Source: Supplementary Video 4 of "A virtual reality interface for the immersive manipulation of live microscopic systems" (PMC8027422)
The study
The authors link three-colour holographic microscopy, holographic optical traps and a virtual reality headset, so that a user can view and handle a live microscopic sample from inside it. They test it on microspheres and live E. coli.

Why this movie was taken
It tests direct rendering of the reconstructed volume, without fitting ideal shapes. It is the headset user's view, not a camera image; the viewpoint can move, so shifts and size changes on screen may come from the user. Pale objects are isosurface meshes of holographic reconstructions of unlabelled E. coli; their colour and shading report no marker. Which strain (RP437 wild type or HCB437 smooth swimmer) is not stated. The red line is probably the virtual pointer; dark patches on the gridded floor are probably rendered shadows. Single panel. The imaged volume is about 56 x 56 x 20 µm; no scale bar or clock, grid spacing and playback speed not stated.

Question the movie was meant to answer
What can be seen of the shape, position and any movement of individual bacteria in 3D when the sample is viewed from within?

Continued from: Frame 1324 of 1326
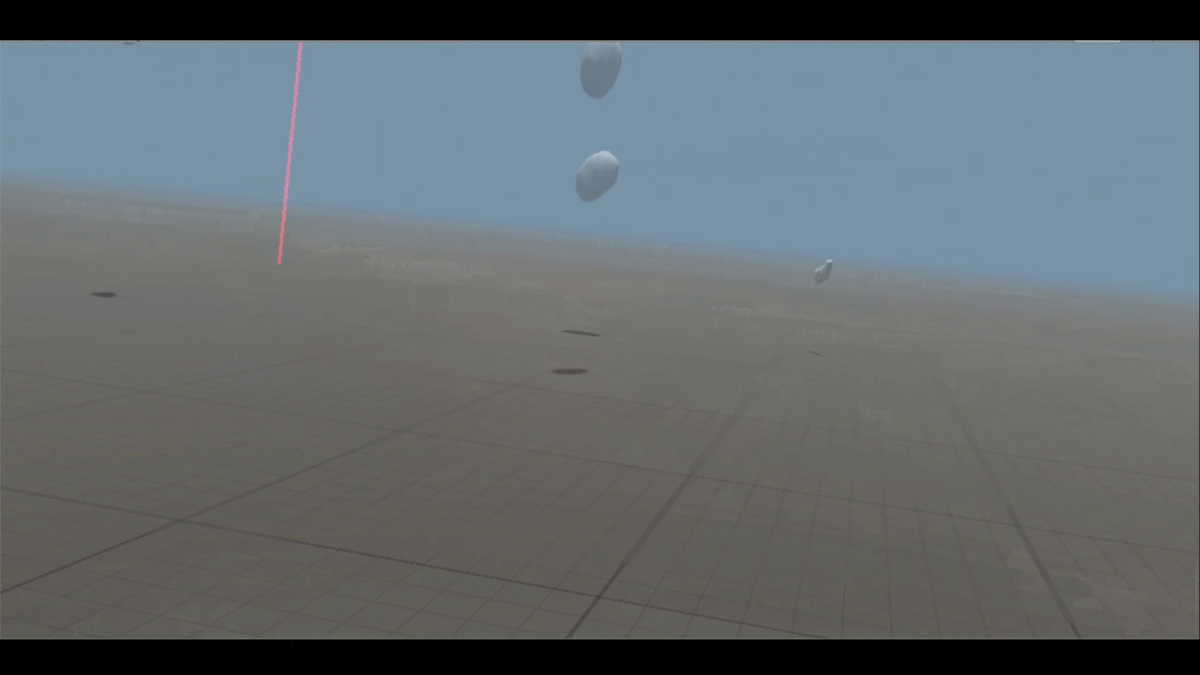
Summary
Individual *E. coli* hang in liquid as a sparse, three-dimensional suspension. In this species, proton-driven motors turn flagellar bundles that push the cell in runs, and clockwise switching causes tumbles; cells without thrust only jiggle, rotate and slowly sink.

The movie very probably shows both states. Single cells can be followed on runs past neighbours that hold their places, for example in frames 124–175, 199–256, 280–319, 646–700 and 967–1003. Some runs go in opposite directions at once (181–199 and around 313–337), so flow cannot explain them. Some change height: one cell descends steadily (562–589). A low cell close to the floor repeatedly follows a curved path (364–412, 466–514 and perhaps 532–562), clockwise seen from above. Other cells stay put for long stretches; one high cell does so from about 205 to 586 while it rocks. The view cuts closer near 592–598. No tumble or growth was established, and many small appearances and disappearances reflect reconstruction dropout.

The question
The movie answers the question largely for position and movement, and less for shape. Bodies and their shadows place cells at different heights and separate cells that overlap in the view (1, 316, 433, 1324). The red frame fits the stated 56 x 20 µm proportions, so it probably outlines the imaged volume and gives a reference against which runs and stationary cells can be told apart despite viewpoint motion. Shape is only coarse: elongated bodies and changing tilts are visible (316, 586), but lobes and specks come and go within a few frames, and steep bodies may be stretched along the optical axis, so true length and width cannot be read. Speed in µm/s, tumbles and strain cannot be determined, because playback speed is unknown and most cells are followed only briefly.

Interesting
First, swimming and stationary cells share the sample almost throughout. I am confident of the contrast but not its cause. In other work, speed distributions of *E. coli* have a low peak attributed to immotile cells (PMC4659942), and no trap marker is drawn here, so lost motility is likelier than trapping. Tracking with flagellar staining would test it.

Second, a low cell turns in smooth, clockwise arcs (364–412, 466–514). In other work, *E. coli* near a solid surface circle clockwise seen from above, with radii often near 10 µm (PMC13078776). Confidence is moderate, because the rendered floor may not be the real surface, the view could be mirrored, and parallax distorts the path. Tracking in sample coordinates at measured distances from the glass would test it: the curvature should fade away from the wall.

Third, a two-lobed body keeps its place and lean beside one corner (about 925–1021, and probably again 1189–1249). Its pieces separate and rejoin within a few frames, which is dropout, but the waist keeps returning, so a dividing cell or two cells end to end are both possible. Imaging fluorescent FtsZ or a membrane dye alongside the holograms for tens of minutes would show whether a real septum forms.

